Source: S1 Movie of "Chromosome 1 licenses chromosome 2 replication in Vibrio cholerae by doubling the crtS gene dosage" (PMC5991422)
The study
V. cholerae has two chromosomes, Chr1 and Chr2. The authors built a strain in which forks leaving the Chr1 origin can be stopped on demand: E. coli ter sites flank the origin, and arabinose induces the ter-binding protein Tus. They use it to ask how replication of the two chromosomes is connected.

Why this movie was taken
To follow live cells while the inducer is present and after it is removed. Cells (probably strain CVC3022; not stated for this movie) grow in a microfluidic chamber at 37 °C. Cell bodies are dark on grey. Green spots (GFP-P1ParB) mark a site near the Chr1 origin, ori1; red spots (tdTomato-pMTParB) mark a site near the Chr2 origin, ori2. Black arrowheads point to ori1, white to ori2. Single panel, 20 numbered frames, one every 10 min; the numbers are not times. Frame 1 is labelled '+ inducer' (0.2% arabinose); the inducer is absent from frame 9 on. Scale bar 2 µm.

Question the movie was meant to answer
What happens to the number and position of ori1 and ori2 spots, and to cell growth and division, with the inducer and after its removal?

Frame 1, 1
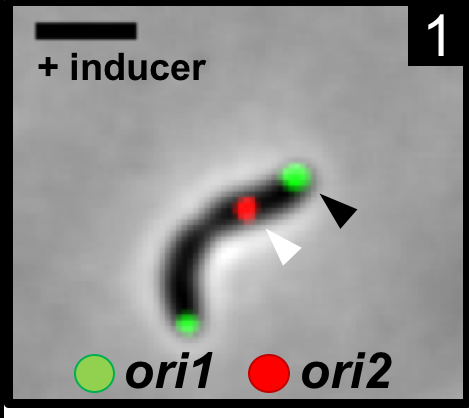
This Vibrio cholerae cell is a curved rod carrying two chromosomes with separate origins and initiators: DnaA fires ori1, and RctB fires ori2. In other work, ori1 is held at the old pole by ParA1 and HubP, and one copy crosses to the new pole after duplication. ori2 sits near midcell in newborn cells and duplicates later. That delay is linked to a Chr1 site, crtS, whose replication by a passing fork licenses Chr2 firing. Tus bound to the ter sites should stop forks soon after they leave ori1, before they reach most of Chr1, including crtS. The experiment thus asks whether Chr2 still replicates, and whether division continues, when Chr1 stalls, and whether release reverses the effect.

With inducer present, the cell has already duplicated and separated ori1, with one focus at each pole, while ori2 remains a single focus about a third of the way from one pole. Either the block still allows the origin-proximal marker to be copied, or those forks started before Tus accumulated. One ori2 focus fits an unreplicated Chr2, but unresolved sisters would look the same. The cell is roughly 4–4.5 µm long and slightly paler near its middle, possibly an early constriction, but no septum is clear. A single frame cannot show whether the forks are stalled.

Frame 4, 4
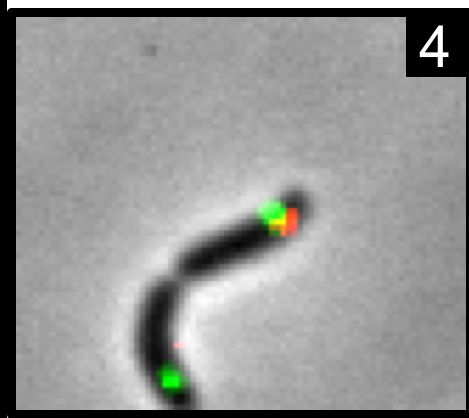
The cell keeps growing and closes its division site while Chr2 still shows a single ori2 focus. The faint midcell pallor in the first note was indeed an early constriction: it deepens within 10 minutes and now nearly separates two end-to-end halves. The half that stays wholly in view is about 3 µm long, and whether the two are fully sealed is unclear. Each half has one ori1, but only one has a clear ori2. The weak speck beside the other half is no brighter than background specks.

This fits Chr2 that has not fired, as expected if stalled Chr1 forks never copy crtS, and would leave the other half without Chr2. Unseparated ori2 sisters, or a copy too dim to detect in the other half, remain possible. The divisome has evidently not waited for two ori2 foci to resolve.

Both ori1 foci leave the pole tips together, between clocks 2 and 3, and still sit just inside them, suggesting looser polar anchoring. Ori2 has moved poleward to overlap its neighbouring ori1. Neither origin has gained a focus.

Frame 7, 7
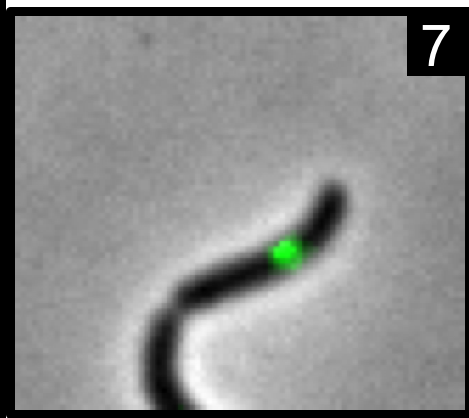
With inducer still present, the followed daughter keeps growing without any sign of starting a new chromosome cycle. It lengthens by roughly 30% in 30 minutes, yet ori1 remains a single focus and no second constriction appears. This fits biomass growth continuing while Tus stalls Chr1, though ori1 that has not fired, or sisters that have not separated, would look the same.

Ori1 has moved inward to about two-fifths of the way from the outer pole, most of that move within the first 10 minutes, which supports loosened polar anchoring. In other work, ori1 that loses its HubP anchor is held at midcell by its ParABS1 system (PMC9140986), so something similar may be acting here; neither protein is labelled.

Ori2 travels with ori1 and overlaps it for 20 minutes, then becomes undetectable at clock 7. The whole field lacks ori2 signal in that frame, including the background specks of earlier frames, so a detection gap is far likelier than loss of Chr2. The other daughter shows no ori2, but much of it is now outside the view. The two daughters still abut at the old division site.

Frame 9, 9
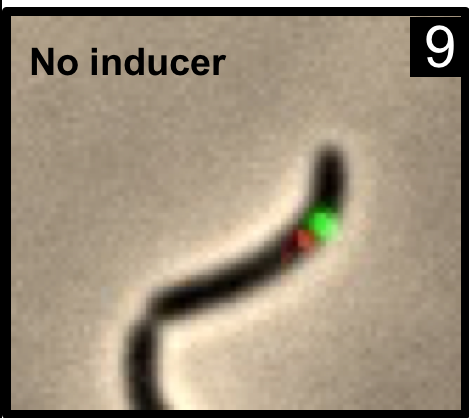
Inducer has just been removed, but the followed daughter still behaves as a blocked cell: it adds mass without adding origins. It lengthens by roughly another 30% in 20 minutes, with one ori1, one resolved ori2 and no new constriction. At about 5 µm it is already longer than its mother was when she was constricting, about 4.3 µm at the start, so division appears to be held back along with the origins. A lag after removal is expected, because stopping Tus synthesis does not clear Tus already bound to ter; it must dissociate and be diluted or degraded.

Ori2 is visible again beside ori1 at clocks 8 and 9, so its absence at clock 7 was a detection gap and this daughter kept Chr2. Its uneven shape at clock 9 is too weak to count as two sisters.

Ori1 now sits about a quarter of the way from the outer pole, with ori2 just inside it, so ori1 is not being held at midcell. It stays roughly 1.2–1.5 µm from that pole while the inner side lengthens. The other daughter still lacks a convincing ori2, but is only partly in view.

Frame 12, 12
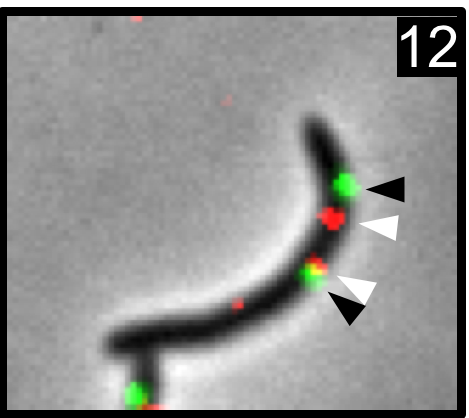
Within 30 minutes of inducer removal, the followed daughter restarts its chromosome cycle: both origins now show at least two separated foci. Stalled Chr1 forks have probably resumed as Tus cleared, though separation of already copied sisters, or fresh ori1 initiation, remains possible. The ori2 timing is tight for licensing. In synchronized cells, forks run at about 22 kb per minute and crtS lies about 800 kb from ori1 (PMC5854411), a trip of some 35 minutes, so either forks were faster here, some passed the block earlier, or copied ori2 sisters had not separated.

One ori1 keeps its distance from the outer pole while its partner, probably the new sister, appears nearer midcell. At clock 11 the only strong ori2 lies well inward, about 2.5 µm from the single clear ori1. At clock 12 two strong ori2 lie nearer the ori1 foci, and a weaker third, brighter than any background speck in the frame, lies close to the clock 11 position, so it may be real. The order of duplication is therefore unresolved.

The cell lengthens by nearly half without a visible constriction, so division lags behind origin recovery. The first division is now complete: at clock 12 its inner pole slides past the other daughter. That daughter has shown ori2 beside its ori1 since clock 10, so it kept Chr2 too.

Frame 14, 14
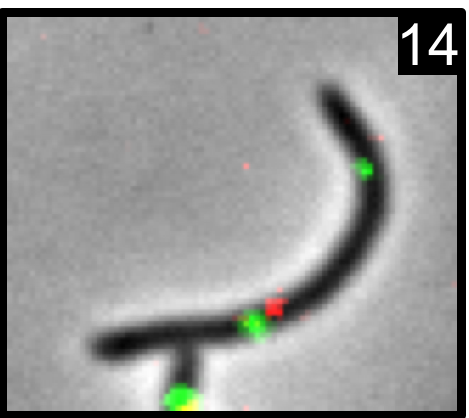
The restarted cell now pulls its chromosome copies apart, pointing to active segregation after release from the block. The ori1 sisters more than double their separation in 20 minutes, mostly in the second half, while the cell lengthens only about 20%, too little to carry them that far apart. Movement is lopsided: one ori1 stays near the outer pole while its sister crosses midcell to about a third of the length from the inner pole. That resembles normal ParA1-driven transport, although neither is at a pole.

Chr2 also spreads: at clock 13, a weaker ori2 overlaps the outer ori1 and a strong one lies beyond the inner ori1. The inner ori2 lies only about 0.4 µm farther from the outer pole than the weak third signal at clock 12, supporting that signal as a real ori2. If so, an inner Chr2 copy was already well separated then, before the inner ori1 caught up with it. At clock 14 only the inner ori2 is clear, now just behind the ori1 that has overtaken it; the missing outer one is probably another detection gap rather than loss.

No constriction is visible, so division still lags behind growth and segregation.

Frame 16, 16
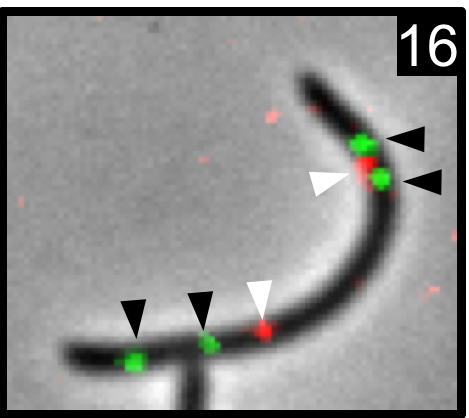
The released cell now has four separated ori1 copies but only two ori2, so Chr1 has moved a further doubling ahead of Chr2. The outer ori1 resolves into a close pair within 10 minutes, and the inner one follows by clock 16. DnaA has probably fired both origins again in a cell that gained mass during the block. The inner pair may simply have resolved later, and delayed separation of origins copied earlier remains possible. Two ori2 beside four ori1 fits the usual order, with Chr2 waiting for crtS to be copied again, though unresolved ori2 sisters would look the same.

The inner sisters are already about twice as far apart as the outer pair. One has moved well toward the inner pole, which suggests directed transport. Ori2 reappears between the outer ori1 pair, confirming that its absence at clock 14 was a detection gap.

The cell lengthens by roughly 15% with no clear midcell constriction, so division still lags.

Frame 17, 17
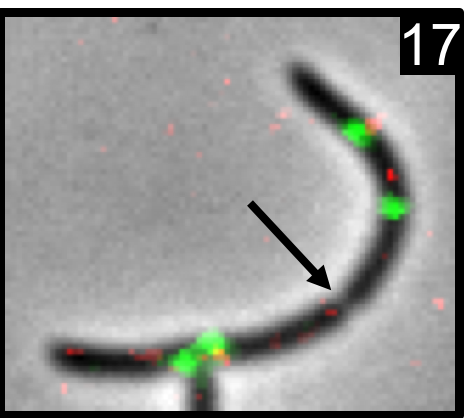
The released cell now begins to divide: a narrow, paler notch appears almost exactly at its midpoint, where none was clear 10 minutes earlier. The halves are not visibly separated. Two ori1 foci lie on each side, so this division would share Chr1 origins equally. The divisome has probably assembled between two segregated chromosome masses. In other work, the nucleoid-occlusion factor SlmA keeps FtsZ off unsegregated DNA until late in the cycle, but neither is labelled here.

The outer ori1 sisters double their separation while the cell lengthens only about 7%, too little to explain that spread. The inner sisters do the reverse: the one nearest the inner pole moves back, more than halving their spacing. This weakens my earlier inference of directed transport toward that pole.

Ori2 signal is too weak and scattered to count. Specks near ori1 in both halves fit each half keeping Chr2, but do not show another Chr2 duplication.

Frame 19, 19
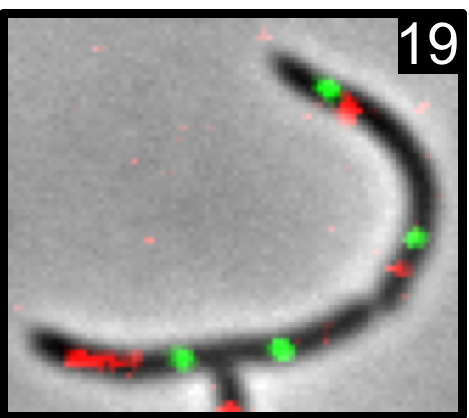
With more Chr1 replicated, Chr2 is now probably catching up, while the released cell keeps dividing. At clock 18 the outer half shows two ori2 patches less than 1 µm apart, near its inner ori1. By clock 19 it has two clear ori2 foci about 4 µm apart, one beside each ori1. One sister has probably been carried to the outer side within 10 minutes, unless it was already there undetected. That makes at least three ori2 in the cell, 20–30 minutes after four ori1 were seen. This order fits second-round Chr1 forks copying crtS and licensing RctB to fire ori2; in other work a fork needs roughly 35 minutes to get there (from rates in PMC5854411). Ori2 detection was too patchy to time the firing. The inner half's long ori2 streak could be unresolved sisters or one moving focus.

Both ori1 pairs spread much faster than the cell grows: separation more than doubles in the outer half and roughly triples in the inner, while length rises only 15–20%. In the inner half, mainly the sister nearer the division site moves, so the convergence at clock 17 was transient.

The notch persists as a clearer, kinked constriction between halves carrying two ori1 each. Both halves keep lengthening, but complete separation is not visible.

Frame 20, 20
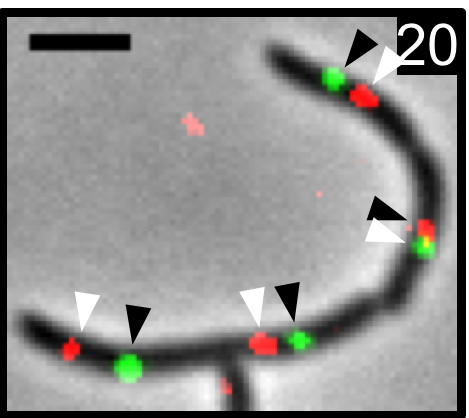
Chr2 has now caught up with Chr1: the released cell carries four ori1 and four ori2, two of each in both halves. The ambiguous ori2 streak of clock 19 gives way to two foci nearly 4 µm apart, one near the inner pole and one beside the ori1 nearer the division site. One sister probably travelled there within 10 minutes, unless it was already present but undetected. Four ori2 after four ori1 fits crtS licensing, though crtS itself is not seen.

The inner ori1 pair spreads by about three quarters, with the polar-side sister moving most, while the cell grows only about 5%, pointing to active segregation. The outer pair barely widens. There, the ori2 nearer the division site shifts away from it to overlap ori1.

The kinked constriction persists between halves of about 7 µm, without visible separation. Inducer removal thus restores balanced origin numbers, but division has not caught up with growth.

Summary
*Vibrio cholerae* normally fires Chr1 from ori1 with DnaA. A passing Chr1 fork copies crtS, which licenses RctB to fire ori2. Tus should stop Chr1 forks near ori1, before crtS.

With inducer present, the cell began with two polar ori1 and one ori2 focus (frame 1). An early constriction nearly separated two daughters by frame 4 (30 min); they visibly slid past each other at frame 12. The followed daughter kept growing under inducer with one ori1 and at most one resolved ori2.

The inducer was absent from frame 9 (80 min). Both origins showed at least two foci at frame 12 (110 min), about 30 minutes later, probably as Tus cleared and forks resumed. The ori1 copies then moved apart faster than the cell grew, and four were visible by frame 16 (150 min). A midcell constriction appeared at frame 17 (160 min). By frame 20 (190 min), the roughly 14 µm cell held four ori1 and four ori2, two of each per half, and had not visibly separated.

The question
The movie answers the question partly. With inducer, the followed daughter grows but neither origin resolves into more foci, and no new constriction appears (frames 4–9), although by frame 9 it is longer (5 µm) than its mother was when already constricting (4.3 µm). The division completed early had begun by frame 1. After removal, growth continues at a similar rate at first, with length doubling in about 55 minutes on either side. Ori1 goes from one to two to four foci (frames 9, 12, 16), and ori2 from one to two, possibly three, to four (frames 9, 12, 20). Both spread along the cell, and constriction resumes at frame 17. The four-focus stage favours ori1 before ori2. The first doubling leaves their order unresolved: ori2 separates within 20–30 minutes of removal, whereas published fork rates imply about 35 minutes from ori1 to crtS (PMC5854411).

In the paper's companion movie, after crtS excision, ori2 stays a single focus as cells elongate and divide, as expected if Chr2 depends on crtS. Here, one cell, patchy ori2 detection, no uninduced control and no view of forks or crtS mean that the movie cannot prove the licensing mechanism.

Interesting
1. Both ori1 leave the pole tips at once during the block (frames 2–3), and from frame 5 the outermost stays about 1–2 µm from its pole, even after release. Without HubP, ori1 is instead held at midcell (PMC9140986), so simple loss of that anchor is not an obvious fit. The movement is clear; the cause is a guess. Imaging labelled HubP and ParA1, with and without inducer and in cells lacking the ter sites, would test this.

2. Ori1 remains one focus while the blocked daughter grows substantially (frames 4–9). Either DnaA does not refire, or copied sisters stay together. I cannot tell which. Measuring ori1-proximal copy number by sequencing or digital PCR during the block would separate these.

3. The first division nearly closes with only one resolved ori2, yet the other daughter clearly shows ori2 from frame 10. In the crtS-excision movie, by contrast, one daughter is left with no visible ori2. Unresolved ori2 sisters may have been shared out here, or ori2 may have been missed, as at frame 7, when the whole field lacks ori2 signal. Labelling FtsZ and several Chr2 sites, with copy-number measurements, would test whether division proceeds before Chr2 separates.

